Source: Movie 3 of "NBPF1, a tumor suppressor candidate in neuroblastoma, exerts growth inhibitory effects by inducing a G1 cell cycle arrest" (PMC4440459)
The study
The authors study NBPF1, a gene first found disrupted in a neuroblastoma patient, by forcing its expression in human cell lines and examining the cells by live imaging, flow cytometry, and RNA and protein measurements.

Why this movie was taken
To follow the protein in living cells in which aphidicolin, an inhibitor of nuclear DNA replication, is used to block the cell cycle at early S phase. HEK293T cells (human embryonic kidney line) were transiently transfected with a plasmid encoding NBPF1 fused to EGFP; aphidicolin was added 24 h after transfection and filming began at 48 h. Single panel: grey is transmitted light (DIC), colour is EGFP fluorescence in pseudocolour, blue for low and yellow for high levels. Cells without colour have no visible EGFP signal. Spinning disk microscope, 40x oil objective, one image every 10 min for 15 h; clock in minutes at top left (0 to 900). No scale bar is given. A separate movie shows an EGFP-luciferase control.

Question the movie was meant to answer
How do the level and distribution of EGFP-NBPF1 in individual cells behave over time under aphidicolin?

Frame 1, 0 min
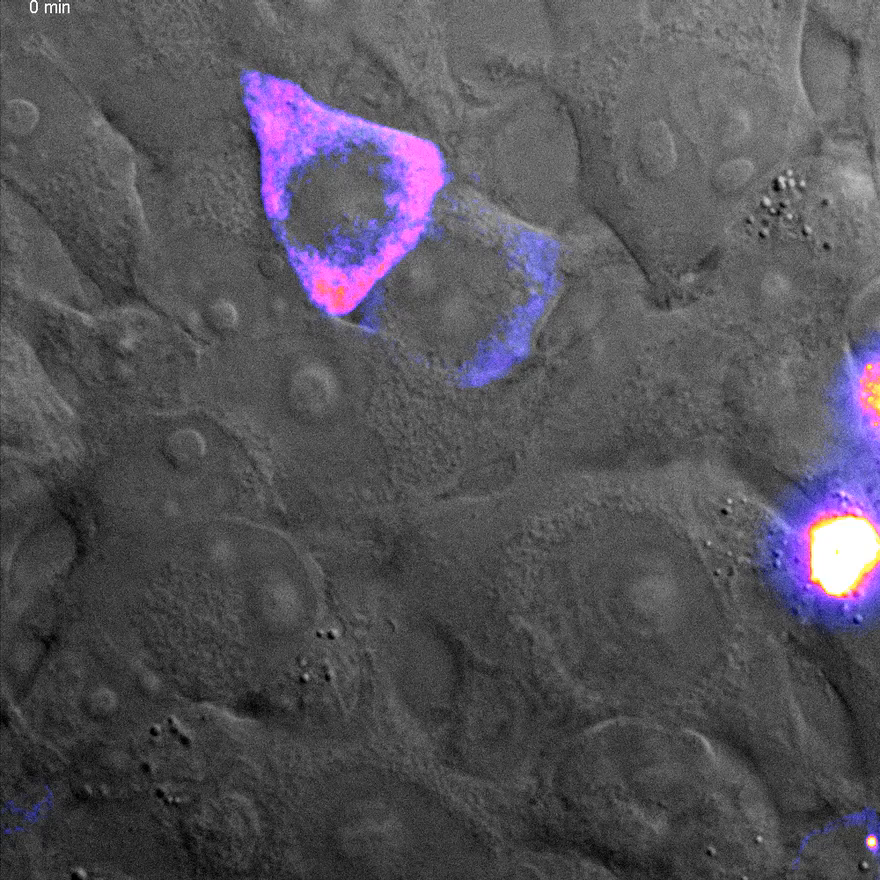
These HEK293T cells carry an EGFP-NBPF1 plasmid, and each cell's fluorescence reports the balance between making the fusion protein and losing it by degradation, leakage or dilution at division. Aphidicolin inhibits the replicative DNA polymerases, so cells entering S phase stall while transcription and translation can continue. With division blocked, dilution should largely drop out, and filming single cells can show whether the protein accumulates, holds steady, disappears or relocates.

After about 24 h in the drug, the cells form a crowded, attached layer. Many have large, smooth nuclei with prominent nucleoli, and I see no clear mitotic figures; this fits an interphase block, though one frame cannot prove arrest. Most cells show no detectable EGFP, while the expressers differ widely, probably because they took up different plasmid doses. Two neighbours, one moderate and one weak, hold EGFP-NBPF1 in the cytoplasm around a nearly signal-free nucleus. The fusion is probably too large to diffuse freely through nuclear pores, but active export or cytoplasmic anchoring could also contribute. Both cells remain spread and look intact. By contrast, a very strong expresser at the edge of the field has compact, saturated signal; it may be rounded or dying, but its glare hides where the protein sits.

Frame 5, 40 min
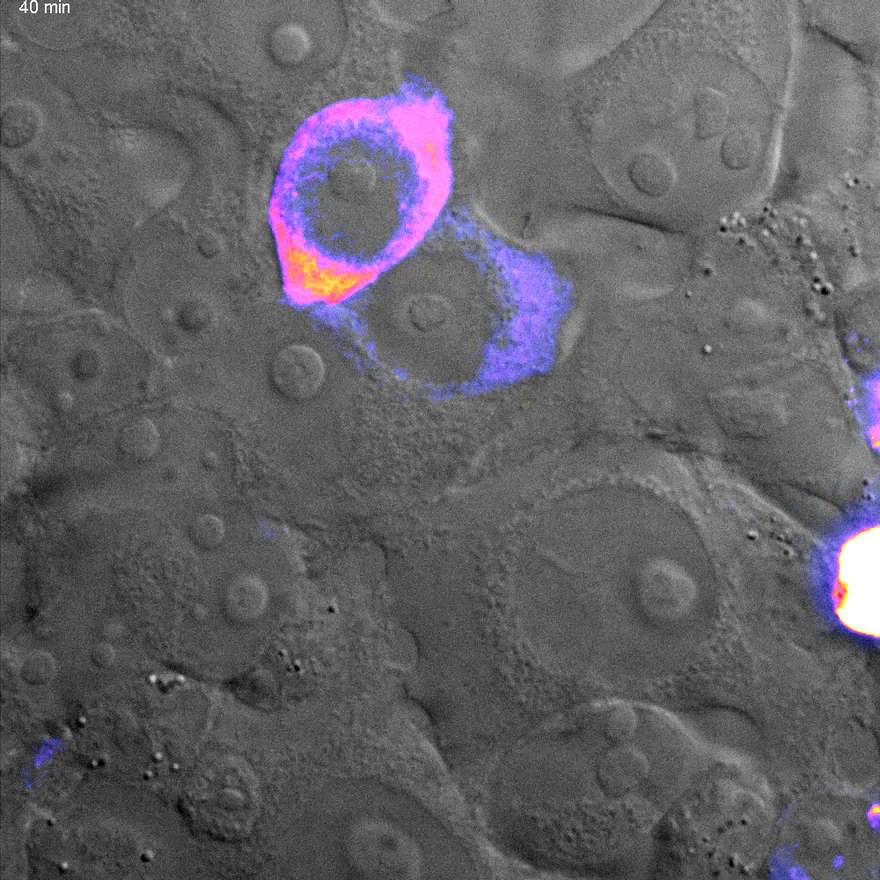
The brighter EGFP-NBPF1 cell is remodelling its shape while staying in interphase. Over the first 20 min it pulls in a pointed corner and becomes a compact oval, then extends a short process directed away from its weaker neighbour. This is probably actomyosin contraction with local loss of adhesion, followed by new protrusion. It is not mitotic rounding, because the nucleus stays outlined with a visible nucleolus.

EGFP-NBPF1 brightens most at the pole opposite that process, mainly from 30 min. Cytoplasm gathering into a thicker region could cause this without new protein. The weaker neighbour is more informative: it keeps roughly the same spread shape, yet its cytoplasmic signal rises gradually and extends further around the nucleus. Continued synthesis under aphidicolin would explain that, although nucleoli also sharpen across the field, so a focus shift may contribute. Both nuclei still largely exclude the fusion, so there is no sign of nuclear entry, and neither cell divides.

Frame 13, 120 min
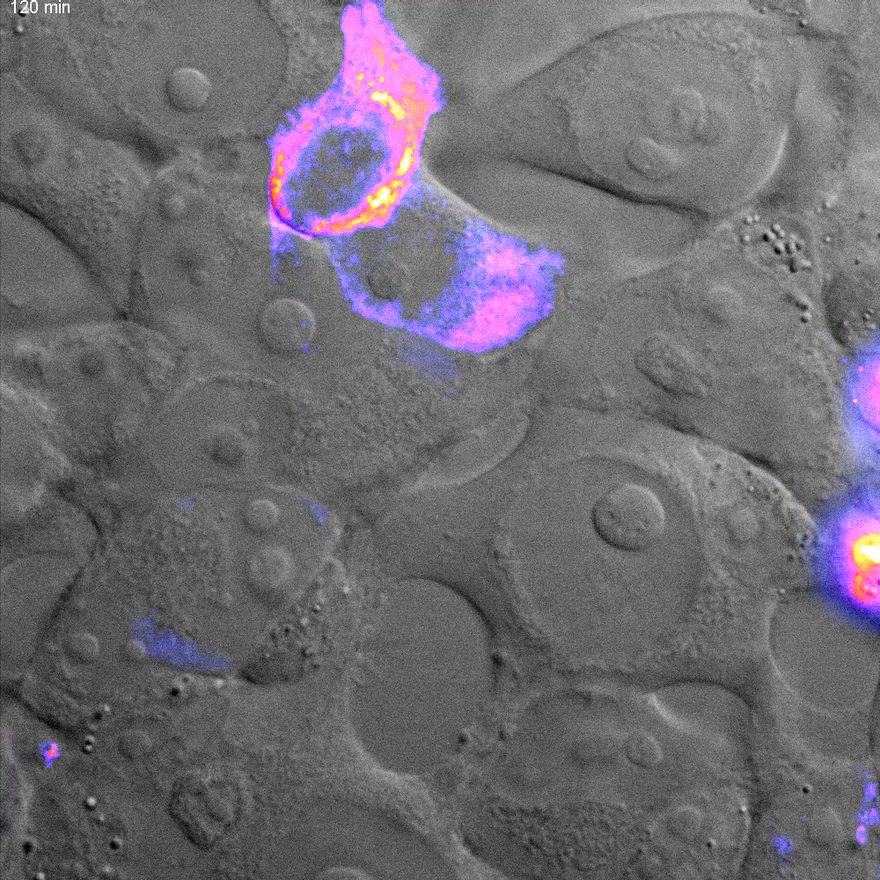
The weaker EGFP-NBPF1 cell keeps gaining fusion protein without dividing. Its thick cytoplasmic lobe passes from low to intermediate signal, mostly after 70 min, while its area changes little, so synthesis probably outpaces loss. Cytoplasmic thickening or refocusing could add to this. Faint cytoplasmic patches also emerge in a previously almost dark cell that lies on its own, away from the two neighbours.

The brighter cell extends its process into a broad protrusion and narrows around its nucleus. Its strongest signal changes from one polar mass to granular patches hugging the nucleus, perhaps crowded cytoplasm, vesicles or aggregates. Flecks over the nucleus could be cytoplasm above or below it, so nuclear entry is not established.

The very strong edge cell flickers rather than fading once: it dips at 60 and 90 min, is fully saturated again at 100 min, and only from 110 min stays dimmer. Such reversals point to focus and to the cell slipping out of view, so leakage from a dying cell is possible but not shown. Smooth gaps widen between neighbours, suggesting local retraction.

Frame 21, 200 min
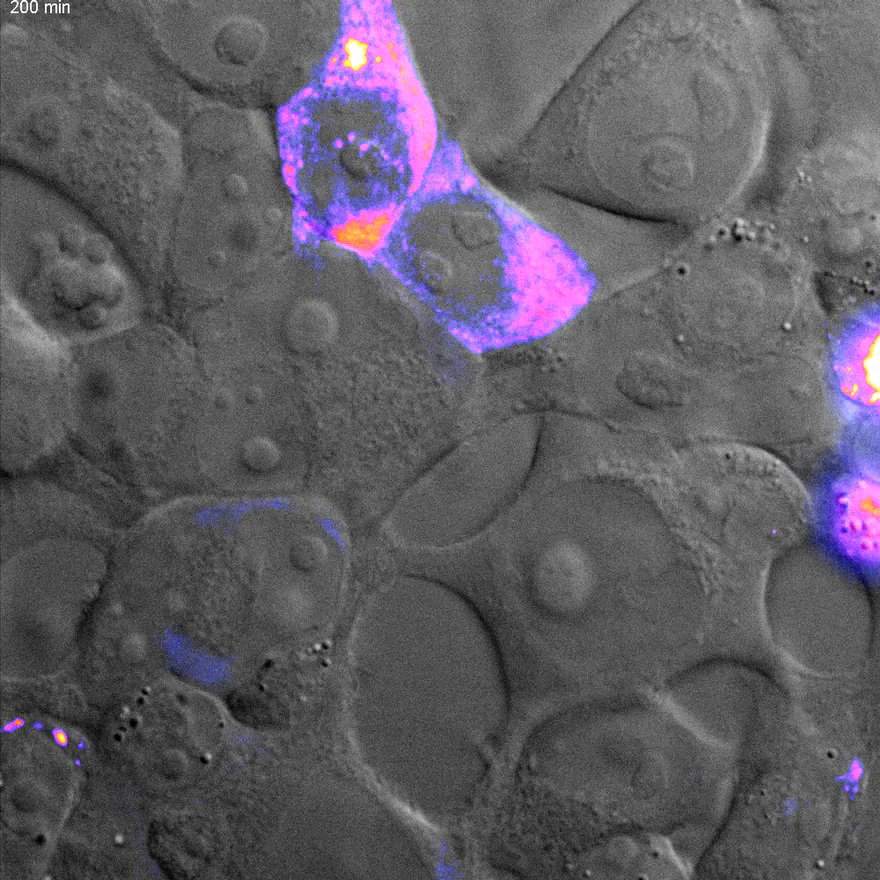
EGFP-NBPF1 keeps building up in the weaker cell, whose thick lobe fills almost uniformly with intermediate signal, most clearly from about 170 min. Its outline stays similar and it does not divide, so continued synthesis under aphidicolin remains the simplest explanation, although changing cell thickness could add to it. Its nucleus, with two nucleoli now sharp, still excludes the fusion.

The brighter cell shortens its process by 150 min, then re-extends it by 200 min. Meanwhile its granular perinuclear rim resolves into a compact focus at the base of the process and a wedge at the opposite pole. Crowded cytoplasm or clustering of the fusion could explain this; lower signal along the rim argues against simple overall accumulation. Puncta remain over the nucleus without filling it.

One edge cell brightens to saturation while the other becomes mottled, though poor focus limits comparison. Lobed, bleb-like structures appear beside an EGFP-negative cell, possibly from stress unrelated to the fusion.

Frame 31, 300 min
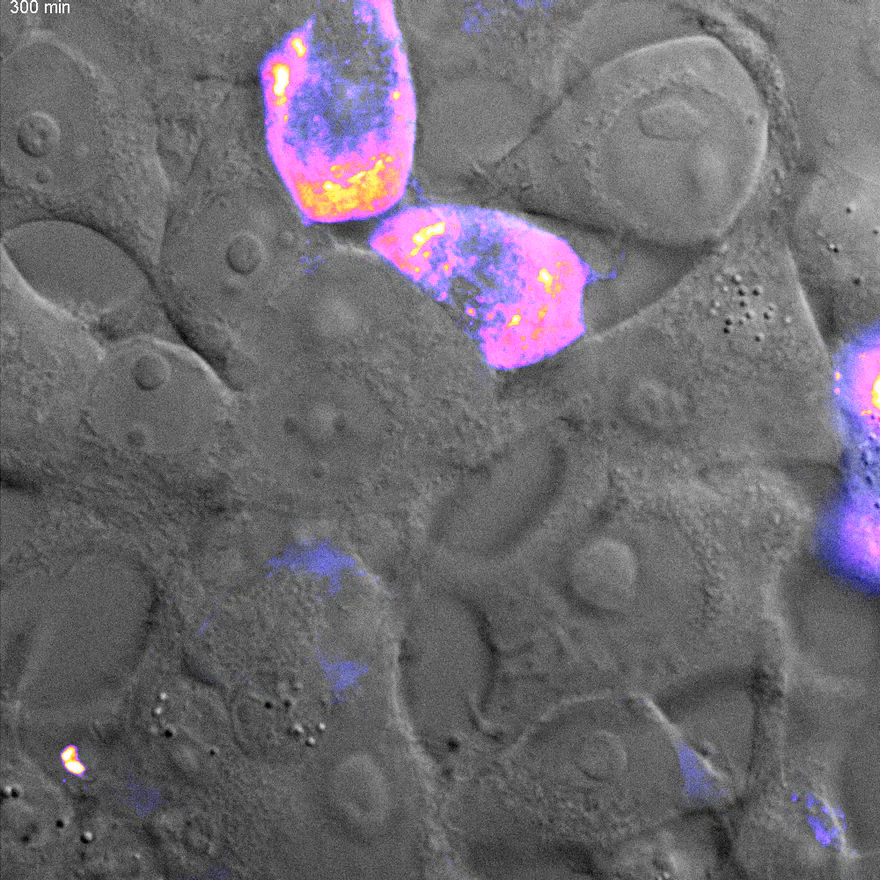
The two EGFP-NBPF1 neighbours separate and contract while their signal rises, and neither divides. Their broad contact at 220 min shrinks to a single corner by 240-280 min as a gap opens beneath it, and by 290-300 min the gap runs between them completely. Faint fluorescent specks and threads stay behind, probably shed from retracting adhesions. Actomyosin contraction with weakening adhesion fits this.

The weaker cell now carries strong signal on both sides of its nucleus, and bright foci appear in its lobe from about 250 min. Continued synthesis could supply the protein, but the cell is also more compact and probably thicker, so crowding must contribute. The foci may be aggregates or vesicles holding the fusion. The brighter cell's polar wedge broadens into a granular band.

By 300 min, low signal veils both nuclei and their borders blur. Overlying cytoplasm in taller cells or a focus shift explains this at least as well as nuclear entry. Another formerly dark cell gains a faint cytoplasmic patch, consistent with late accumulation. The bleb-like lobes seen at 200 min did not persist.

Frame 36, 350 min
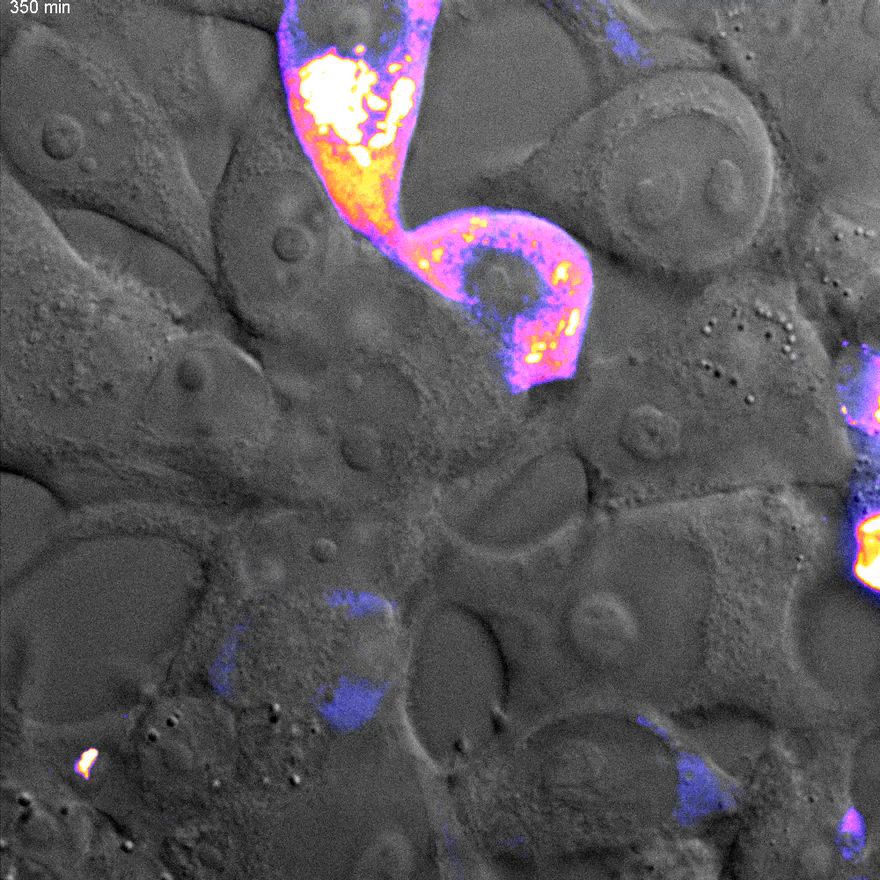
The two EGFP-NBPF1 neighbours regain contact, so their separation was temporary rather than the start of lasting detachment. They touch at one corner by 310 min; the brighter cell then narrows into a tapered end against its neighbour while its nucleus shifts away from the contact. Contraction pulling against renewed adhesion would fit this, though membrane fusion cannot be inferred.

Both nuclei are again distinctly signal-poor at 350 min, with nucleoli visible, which supports overlying cytoplasm as the source of the earlier veil. The brighter cell now shows a large, saturated, lobed cluster of the fusion beside its nucleus. Because it appears within one 10-min step, as nuclei and the edge cell also change sharpness, refocusing probably exposed an existing pool; rapid clustering remains possible, but a sudden synthesis burst is unlikely. Aggregates or a packed vesicle compartment could form it.

The weaker cell's large focus disappears after 320 min and smaller foci persist, so these deposits may be mobile or leaving focus. Neither cell divides.

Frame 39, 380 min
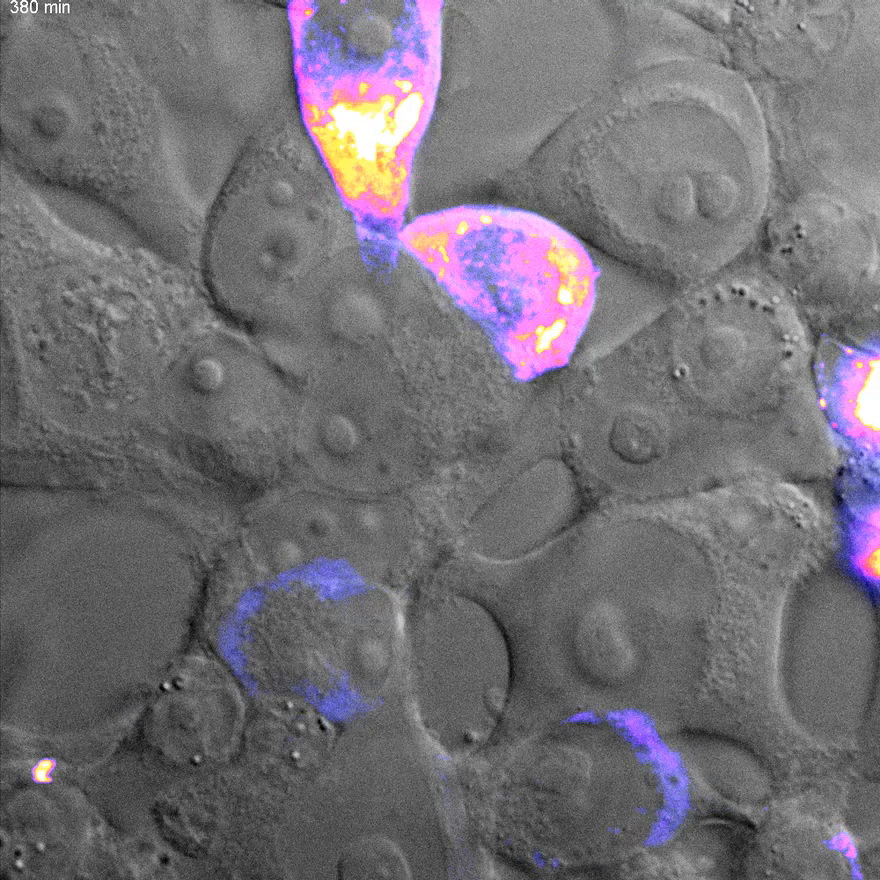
Two faint expressers now show EGFP-NBPF1 along more of their cytoplasm: separate patches become crescents around signal-poor central regions, progressively from 360 min. The lower one also brightens slightly. Slow synthesis during the block could explain this, but patches partly give way to crescents, so cytoplasmic redistribution or refocusing may contribute as much.

The brighter cell keeps its nucleus signal-poor, while its saturated cluster shrinks to a band by 370 min and is still smaller than at 350 min. Fusion protein may be dispersing or leaving the focal plane; degradation cannot be separated from these. Its tapered tip shows a thin, weakly fluorescent foot along the EGFP-negative neighbour from 360 min. The foot comes into view in the same frames as a veil of signal over the weaker cell's nucleus, so both may be thin cytoplasm near the substrate coming into focus, although growth of the foot is possible too.

The weaker cell fills out its concave side into a fuller, compact shape. The veil over its nucleus is likelier to be cytoplasm beneath or above the nucleus than nuclear import, as the earlier veil was reversible. Its foci persist. No cell visibly divides.

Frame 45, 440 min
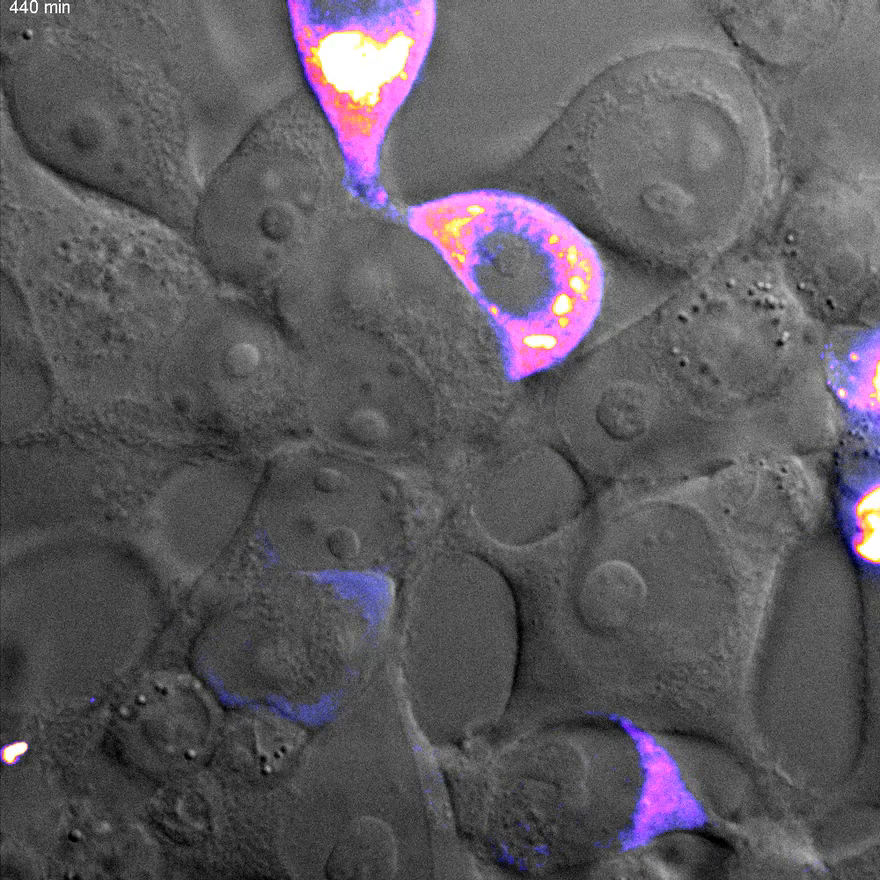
The weaker cell still keeps EGFP-NBPF1 out of its nucleus. The nucleus is clear at 390 min, veiled at 400–410 min, then sharply signal-poor with its nucleolus visible from 420 min. The brighter cell's thin foot is lost and regained in step with that veil, so both probably lie near the substrate and drop out when focus rises. Its saturated cluster is large at 390 min, reduced at 400–410 min and large again from 420 min, which fits a stable pool moving through focus rather than dispersal.

The brighter cell's nucleus and cluster move away from its neighbour while its tapered end thins to a tether, as if the body contracts against a persistent adhesion. The weaker cell's foci persist as discrete bodies, consistent with stable aggregates or vesicles.

The lower faint expresser gathers its crescent into a brighter wedge, so cytoplasmic crowding may add to continued synthesis. The upper one, a rounded cell, carries its weak signal as a nearly closed rim at 420 min and then as a corner patch and a lower rim, without sustained gain. At 440 min a few fluorescent specks appear in the adjoining, so far dark cell, the first sign that it too contains the fusion. No cell visibly divides.

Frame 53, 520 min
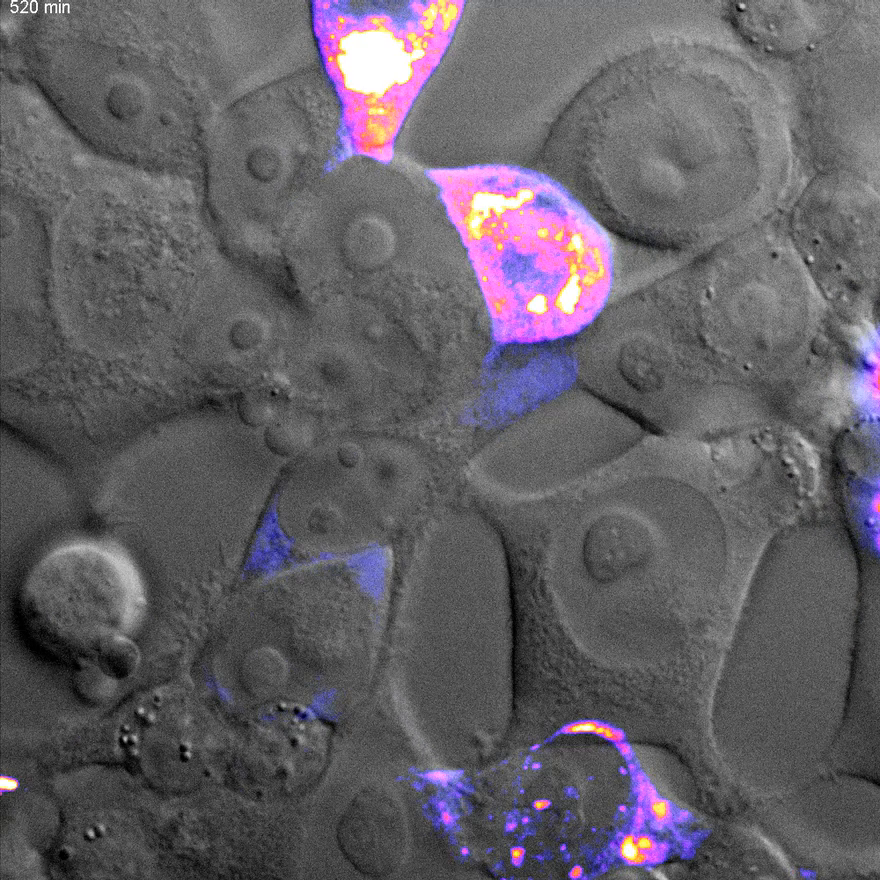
The lower faint expresser shifts EGFP-NBPF1 from a mostly diffuse wedge toward punctate deposits. Small puncta spread around its signal-poor nuclear region from 450 min, and by 510-520 min several are bright, with intense stretches along its rim. Continued synthesis with aggregation or vesicle capture would explain this; focus affects individual puncta but not easily the sustained trend. It resembles the weaker neighbour's earlier foci, suggesting that clustering accompanies accumulation.

Two touching cells now differ: the rounded upper expresser keeps only a corner patch and scraps of rim, while the adjoining cell builds a small fluorescent wedge on its far side. From about 500 min a thin, weakly fluorescent sheet also spreads below the weaker cell and ends sharply against its brighter cytoplasm. It could be that cell's lamella or the other end of this newly expressing cell.

The weaker cell's foci enlarge and partly merge into saturated bodies by 510 min; its nuclear veil comes and goes, so nuclear import remains unsupported. The brighter cell retracts its tether and loses fluorescent contact from about 480 min. A rounded, blebbing EGFP-negative cell appears by 500 min, showing that such stress need not involve detectable fusion protein. No cell visibly divides.

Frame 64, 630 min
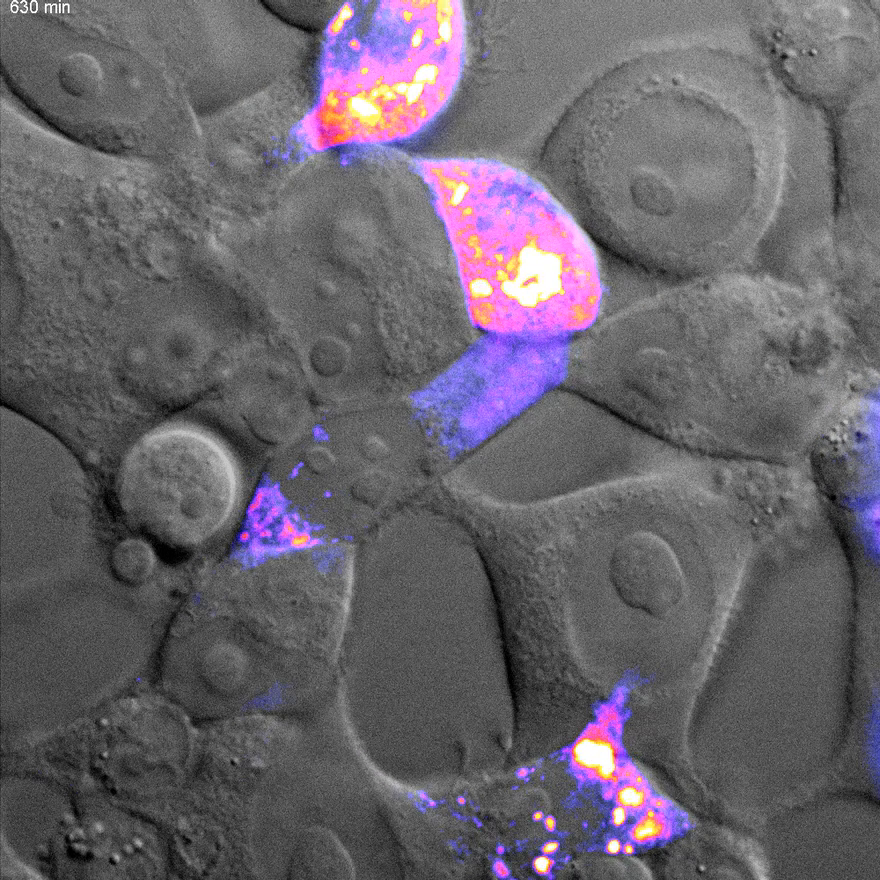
The weaker EGFP-NBPF1 cell gathers its scattered deposits into one large mass. Separate saturated patches flank its signal-poor centre until about 560 min, converge by 580-590 min, and form a lobed body by 610 min that persists. This ordered merging is hard to explain by focus alone. Microtubule-based transport into an aggresome-like deposit is possible: in COS-7 cells another GFP fusion collects into perinuclear aggregates this way (PMC1090566), but no marker tests it here.

The rounded upper expresser loses its EGFP-NBPF1. Its corner patch and rim fade at 540-550 min, and afterwards only brief, weak patches reappear although the cell stays intact with its nucleolus visible. Degradation or leakage fits better than dilution, as it does not divide; a thinner or shifted layer of cytoplasm could also hide a remnant. Its neighbour does the opposite: the wedge beside its nucleus brightens and breaks into puncta, clearest from 590-610 min. The sheet below the weaker cell broadens and brightens too, and by 630 min abuts this late expresser's nuclear region, so it may be the same cell's opposite end.

The lower expresser concentrates puncta into fewer, larger bodies and extends a process. The brighter cell's cluster becomes scattered patches, through fragmentation or defocus. The EGFP-negative rounded cell drifts inward and remodels its blebs without bursting. No cell visibly divides.

